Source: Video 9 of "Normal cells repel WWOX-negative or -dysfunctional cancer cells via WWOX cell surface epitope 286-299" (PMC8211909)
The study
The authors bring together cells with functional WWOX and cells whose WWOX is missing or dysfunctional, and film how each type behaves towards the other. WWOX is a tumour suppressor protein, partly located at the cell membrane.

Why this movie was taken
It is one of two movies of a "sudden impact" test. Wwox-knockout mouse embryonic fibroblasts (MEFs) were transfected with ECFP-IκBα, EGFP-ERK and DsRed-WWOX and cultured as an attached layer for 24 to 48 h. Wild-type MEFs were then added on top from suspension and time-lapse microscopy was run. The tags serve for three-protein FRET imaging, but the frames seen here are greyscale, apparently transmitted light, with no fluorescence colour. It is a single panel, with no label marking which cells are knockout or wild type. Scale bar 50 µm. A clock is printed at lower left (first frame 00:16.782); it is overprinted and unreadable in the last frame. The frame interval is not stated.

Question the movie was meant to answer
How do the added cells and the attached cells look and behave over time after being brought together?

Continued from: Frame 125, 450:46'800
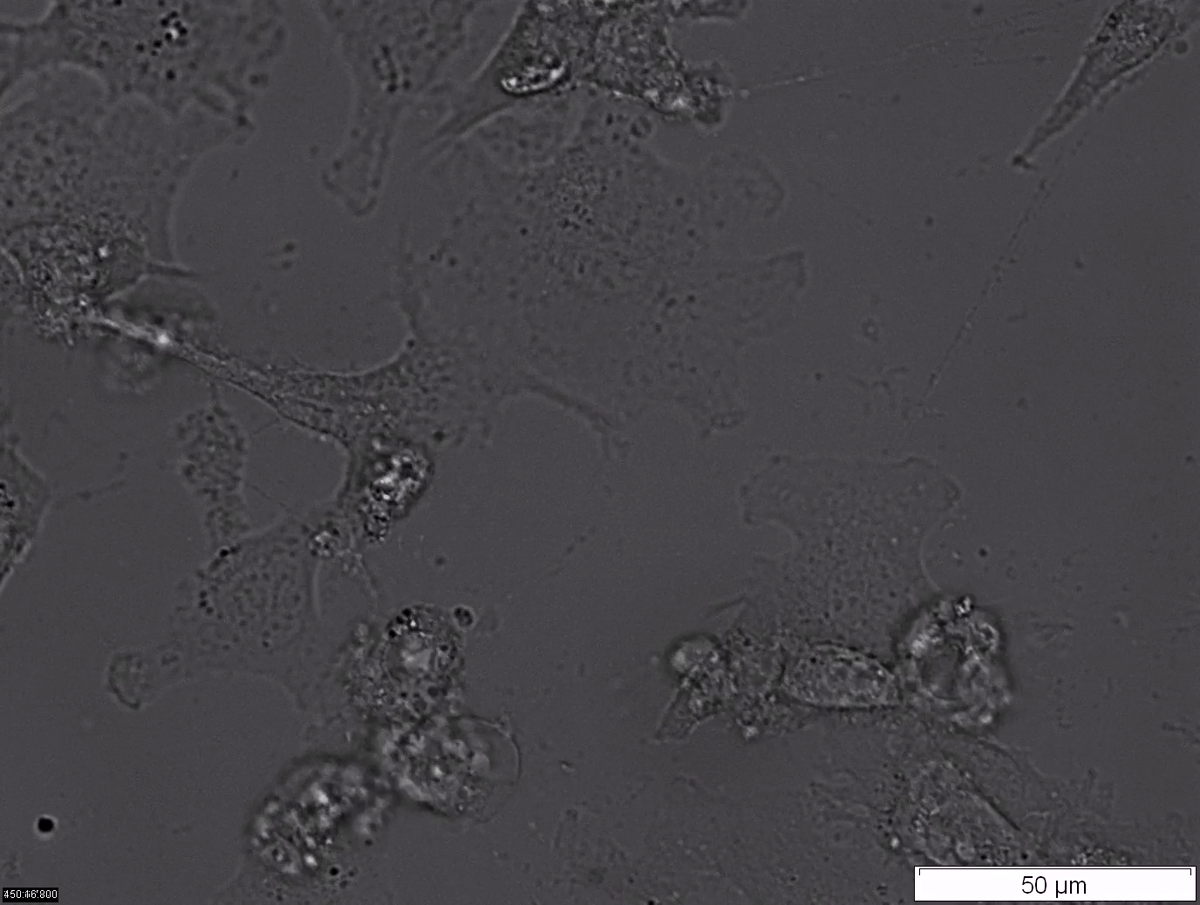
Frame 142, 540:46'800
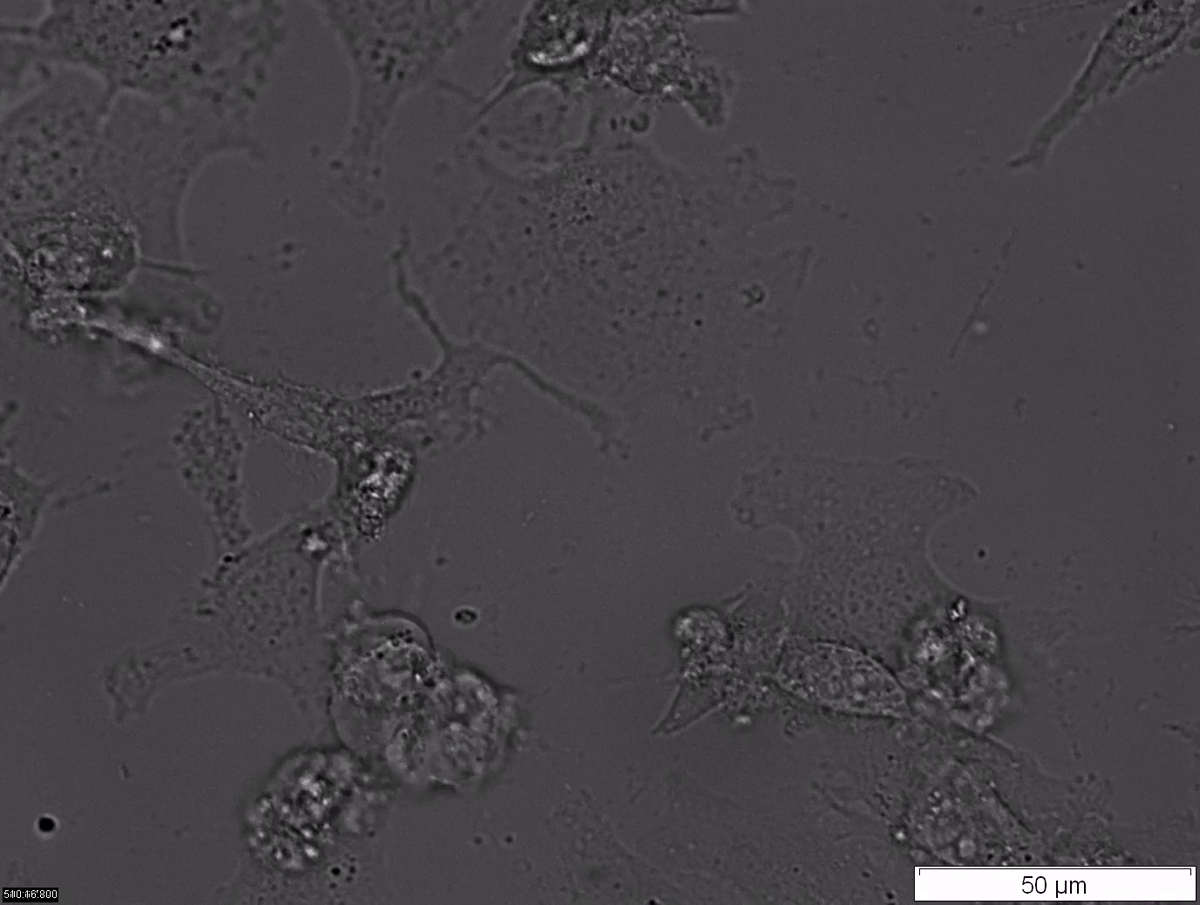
The lower central attached pair now blebs repeatedly while staying intact. The lower cell's smooth lobe changes shape and is lost, and the upper cell pushes out a similar organelle-poor cap as the two bodies press together. This cycling favours pressure-driven blebbing over re-spreading, probably where the membrane peels from a contracting actin cortex. Persistent blebbing can precede apoptosis, but neither cell fragments. The small vesicle stays put as the upper cell edges away, so it has probably detached.

The broad attached cell beside the central granular cell withdraws its lamella progressively, leaving two stiff-looking processes that fork along the edge of the thin disc. Contact with the disc, probably a sensor-expressing knockout cell, could trigger the withdrawal, but tension between the remaining adhesions would also produce that concave shape. The disc stays spread, although its right-hand lobe thins and pulls back, so retraction is not confined to the attached network. The far-right cell stays pressed against the right-hand thin cell without visibly displacing it.

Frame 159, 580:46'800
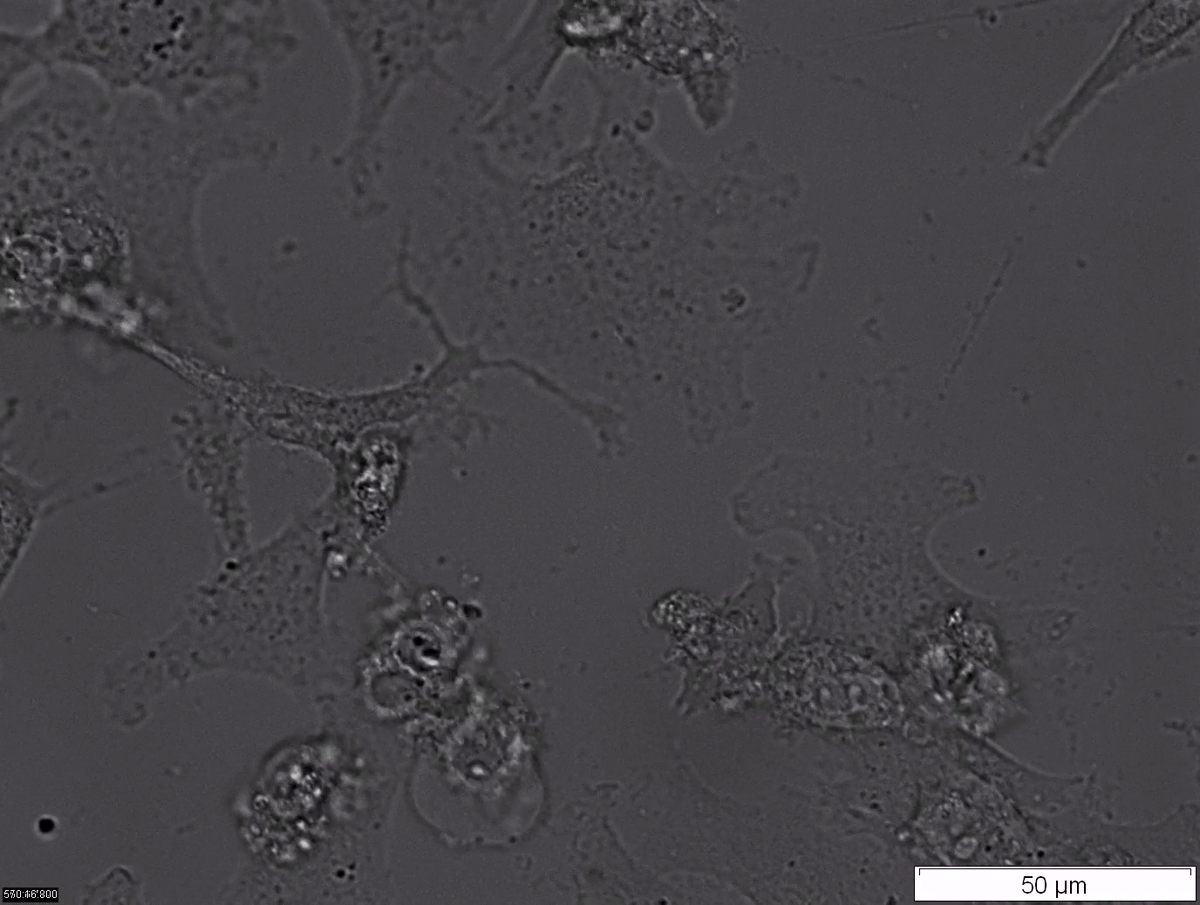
The lower central attached pair now blebs so vigorously that one partner looks badly injured. The upper cell first balloons a clear cap, then within one 15-minute step shrinks into a compact body with dark, ring-bounded vacuoles, while small vesicles and granules gather around it. In that same image the lower cell carries a wide, organelle-poor bubble on its outer side; later images show one on its underside, still inflated at the end. Separate blebs opening at changing sites would explain this as well as one bubble that moved, and pressure lifting membrane off a contracting cortex would drive either. The upper cell's shrinkage could be apoptosis or another form of death, but without a viability marker I cannot choose, and neither cell breaks apart.

The left-hand thin cell stays spread beside them, so the damage is not shared. That fits selective harm but does not prove contact caused it.

In the right-hand network, the small rounded end becomes granular and its lower spike shortens, consistent with further contraction. The right-hand thin cell keeps its broad lobe.

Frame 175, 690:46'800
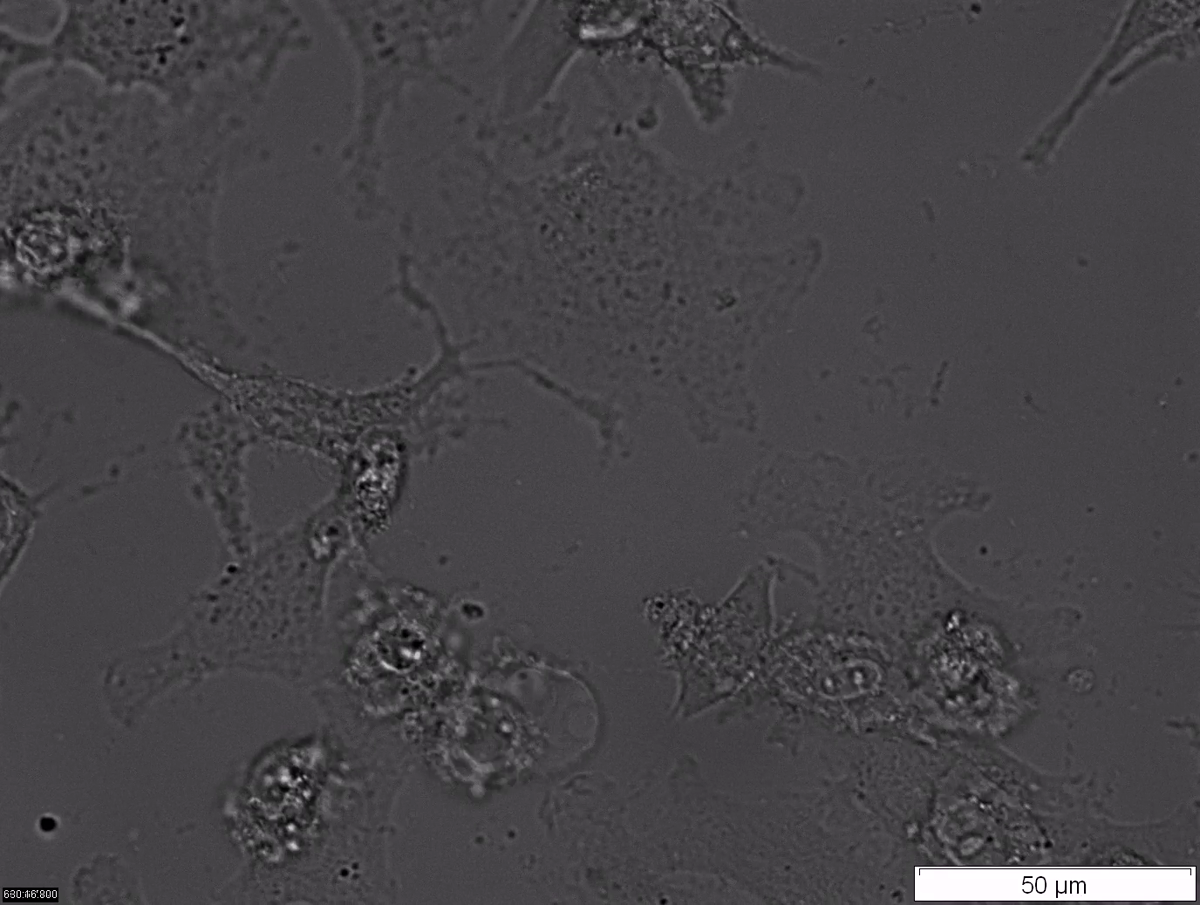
The lower central attached pair is still cycling through blebs rather than breaking apart. The lower cell loses the bubble on its underside, shows a smaller one on its outer flank, becomes angular with almost no bleb, then inflates a new organelle-poor bubble on the side away from its partner. Rounded outlines are already visible inside this bubble by the end. Regrowth at a different site fits local detachment of membrane from a contracting cortex. The upper cell stays compact, granular and surrounded by vesicles. It is probably badly injured, but its fate is still open.

In the right-hand network, the spiky region behind the small rounded end consolidates into a triangular, concave-edged sheet, as expected of a lamella held taut between adhesions. The top cell extends a pointed process again late on, so some attached cells still protrude.

The left-hand thin cell stays spread while a small refractile body at its edge becomes a ring-bordered vesicle over its outline. Uptake, swelling or simple overlap could explain this.

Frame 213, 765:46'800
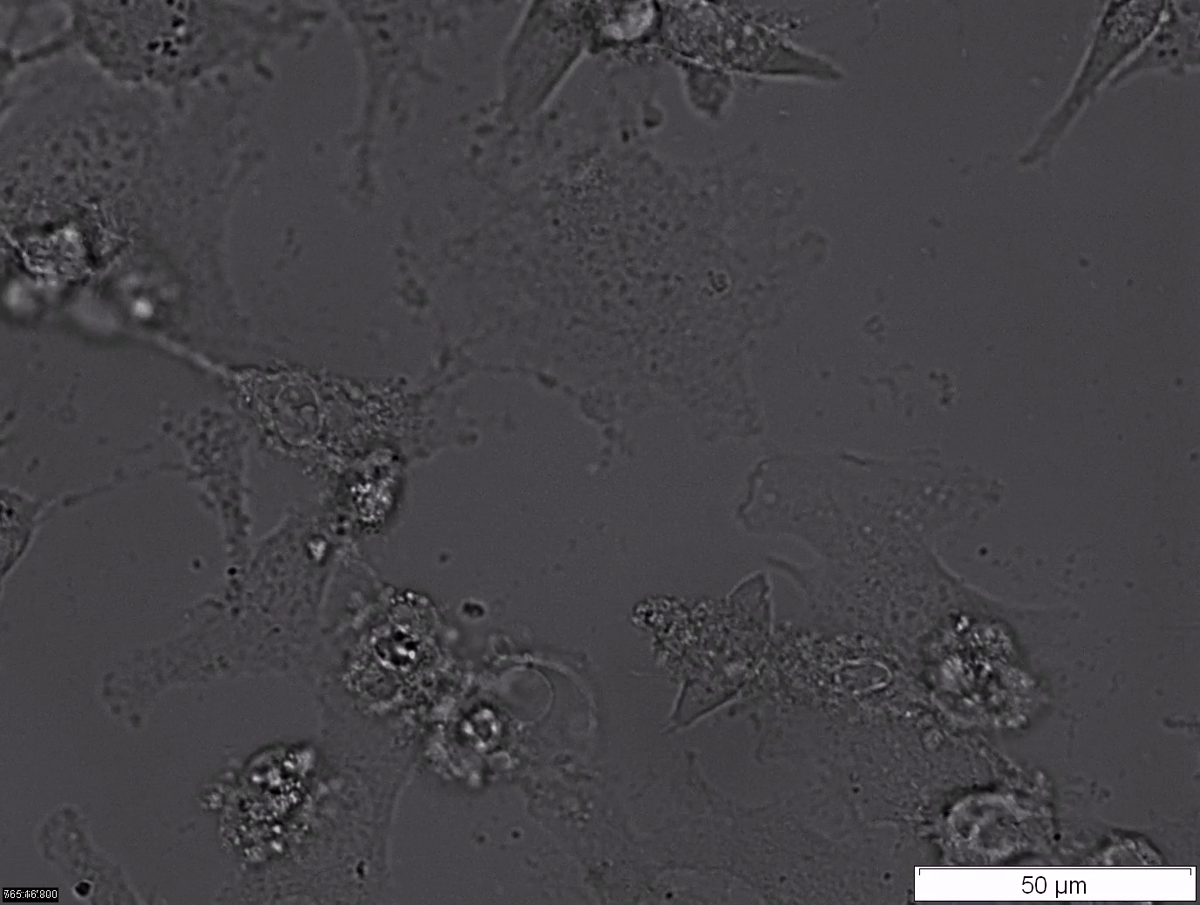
The broad attached cell beside the central granular cell is losing its grip near the thin disc. Its upper forked process detaches from the fork first, then dwindles to scattered remnants, while the other thins to a beaded strand, probably a retraction fibre. As these anchors weaken, the body shortens and its oval nucleus becomes distinct, consistent with release from stretch, though focus may contribute. The disc stays broad, so retraction beside it remains one-sided.

In the lower central pair, the lower cell condenses around a ring-bounded vacuole or nucleus but keeps its large bubble, with rounded outlines inside, throughout. Unlike the earlier blebs, this one is not resorbed. That points to lasting injury over simple bleb cycling, though death is unproven.

The cell at lower right also rounds up beside fine retraction fibres. The ring-bordered vesicle on the left-hand thin cell becomes a compact refractile body again, which weakens the case for progressive swelling; uptake remains unproven.

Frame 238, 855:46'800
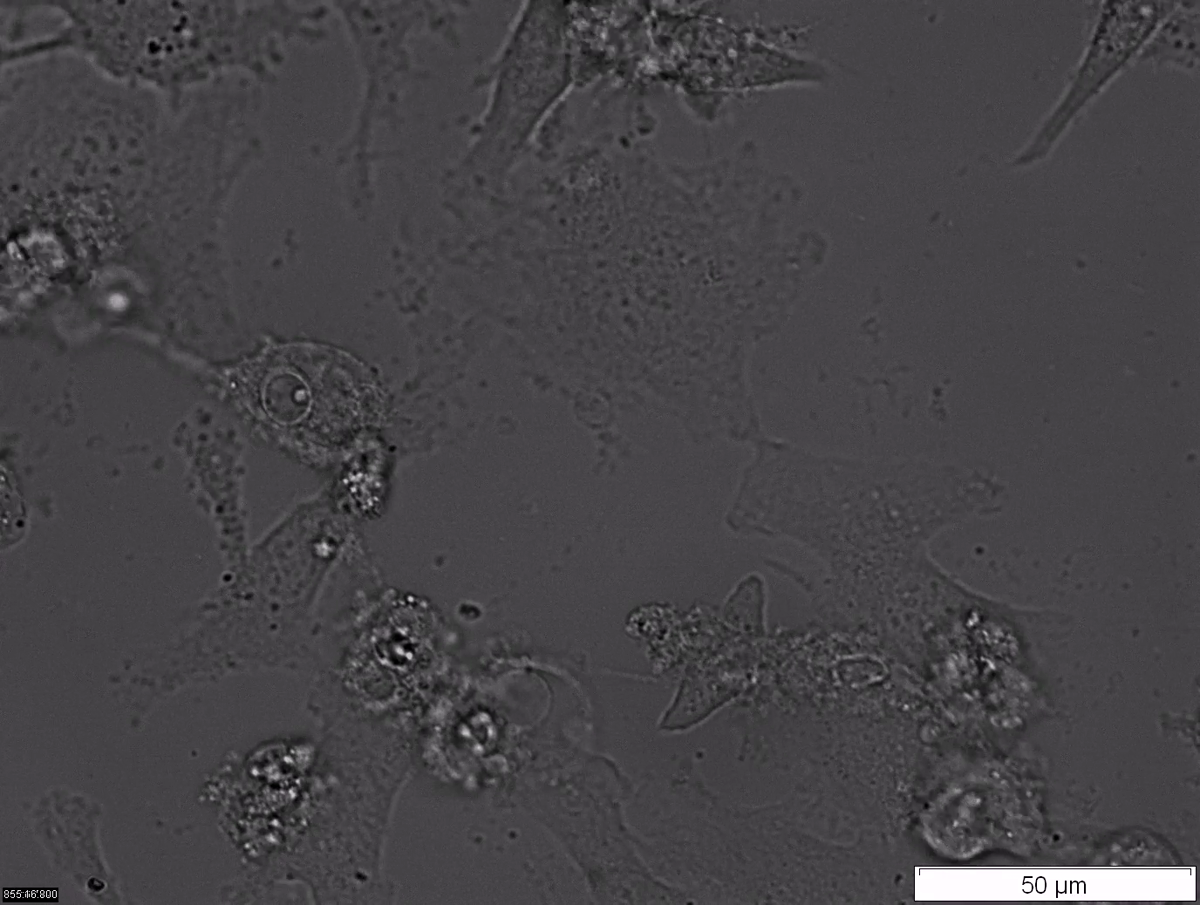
The broad attached cell beside the central granular cell finishes letting go of the disc and recoils into a compact oval. Its remaining strand breaks up early, leaving remnants along the disc. The body then shortens and domes within the first half of the interval and barely changes afterwards. Its nucleus turns from oval to round with a clear nucleolus, as expected when adhesion and actin tension no longer flatten it, though early swelling injury could look similar. The tether on its opposite side still holds, so this is partial detachment.

At the left edge, an attached cell loses its thin process toward the left-hand thin cell and draws away.

By contrast, the disc and the right-hand thin cell's lobe now meet at a corner and stay joined without visible recoil. The left-hand thin cell does thin and pull in its outer lobe, so retraction is not confined to the original network. The lower central pair keeps its unresorbed bubble without fragmenting, leaving death unproven.

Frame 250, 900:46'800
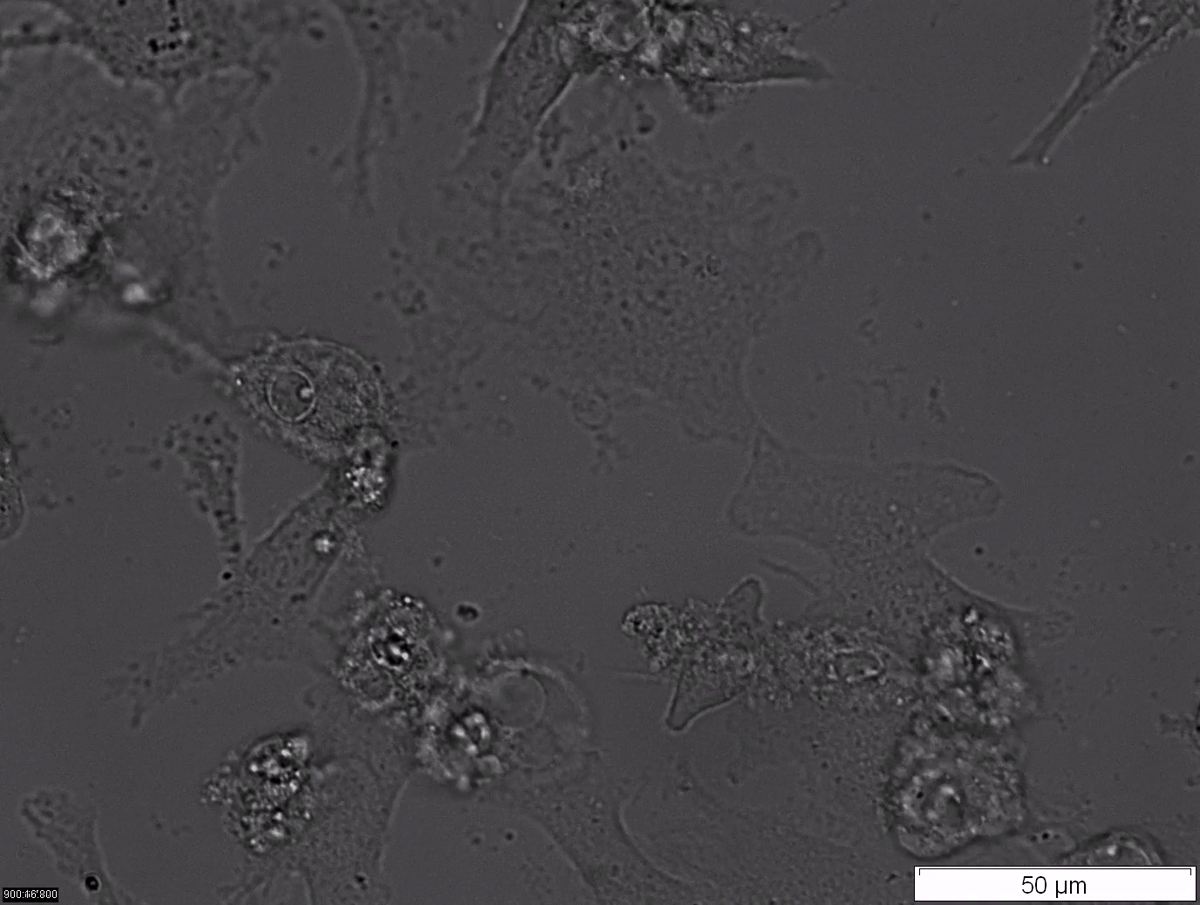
The attached cells keep drawing together rather than dispersing. The granular cell at lower right, rounded earlier, slides about 6 µm inward from the middle of the interval, loses its smooth rim and presses up against the far-right cell. Tension through old contacts could pull it there, and its broader, uneven outline suggests partial re-spreading or surface blebbing.

At upper left, the granular cell gathers its apron into a tighter body early on. The out-of-focus vesicle on its tether then collapses abruptly into a small irregular remnant, probably a bleb that deflated or ruptured. The tether survives, and the oval cell it anchors keeps its round nucleus, so that cell looks stable rather than progressively swelling.

In the lower central pair, the bubble's outer wall becomes rounder and its inner outline fades. It still is not resorbed, fitting lasting injury without proving death. The right-hand thin cell instead smooths and fills out its far corner, probably through renewed lamella, and stays joined to the disc.

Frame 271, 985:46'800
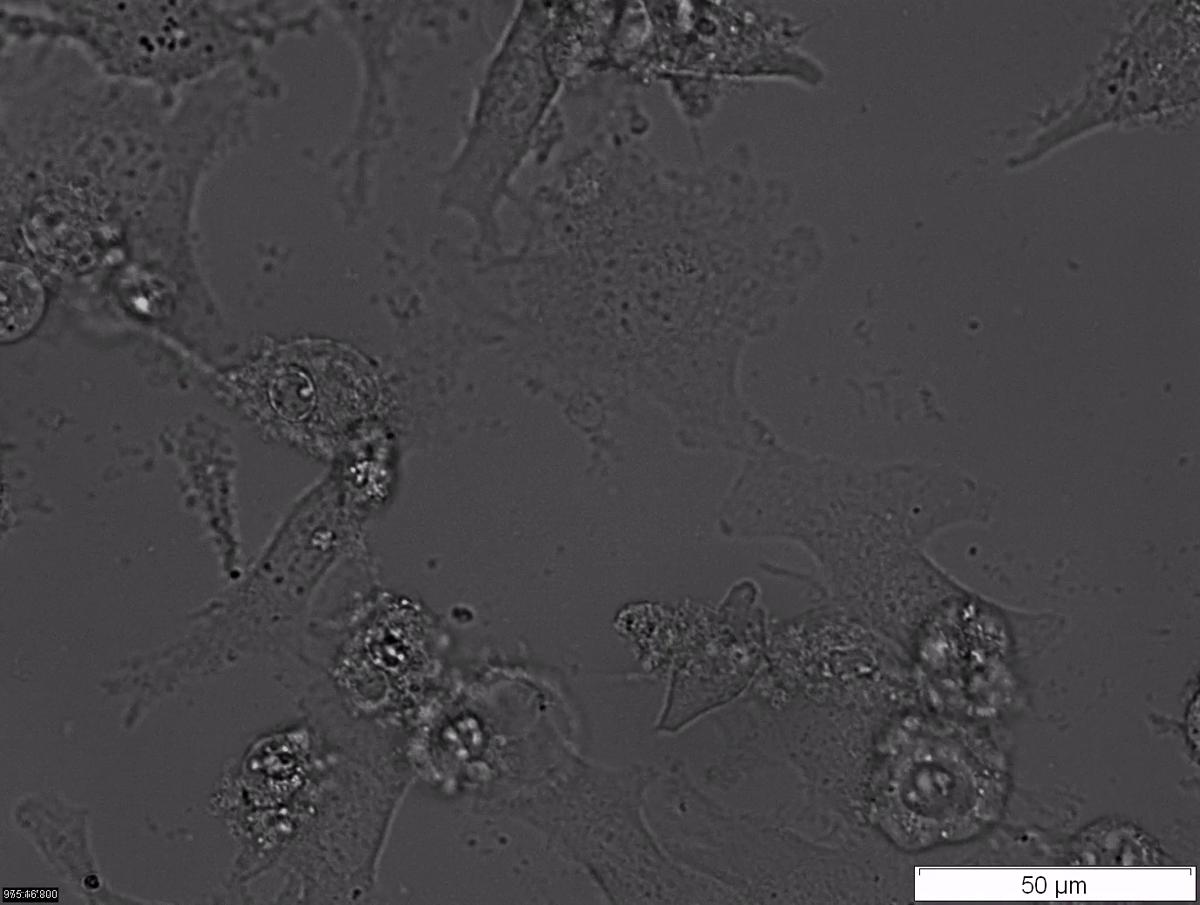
The granular cell at upper left resolves into two parts. Early in the interval its tall, refractile mass slides off to one side and separates as a rounded body roughly 15 µm across, which ends at the left edge with granular contents, leaving a flatter, vesicle-rich region behind. This could be a loosely attached cell shed from its neighbour, or a very large bleb; size and contents slightly favour a cell. I may therefore have been wrong that one cell was gathering in its apron. The tether beside it holds, and the oval cell barely changes.

In the lower central pair, the bubble keeps its round wall until late, then becomes fainter and uneven, suggesting partial deflation or rupture without fragmentation. The granular cell at lower right rounds off again around a distinct nucleus, so re-spreading did not last.

At the top, an attached cell's process widens and forks over the disc, showing that attached cells can still protrude toward a newly spread one. The disc and the right-hand thin cell remain spread and joined.

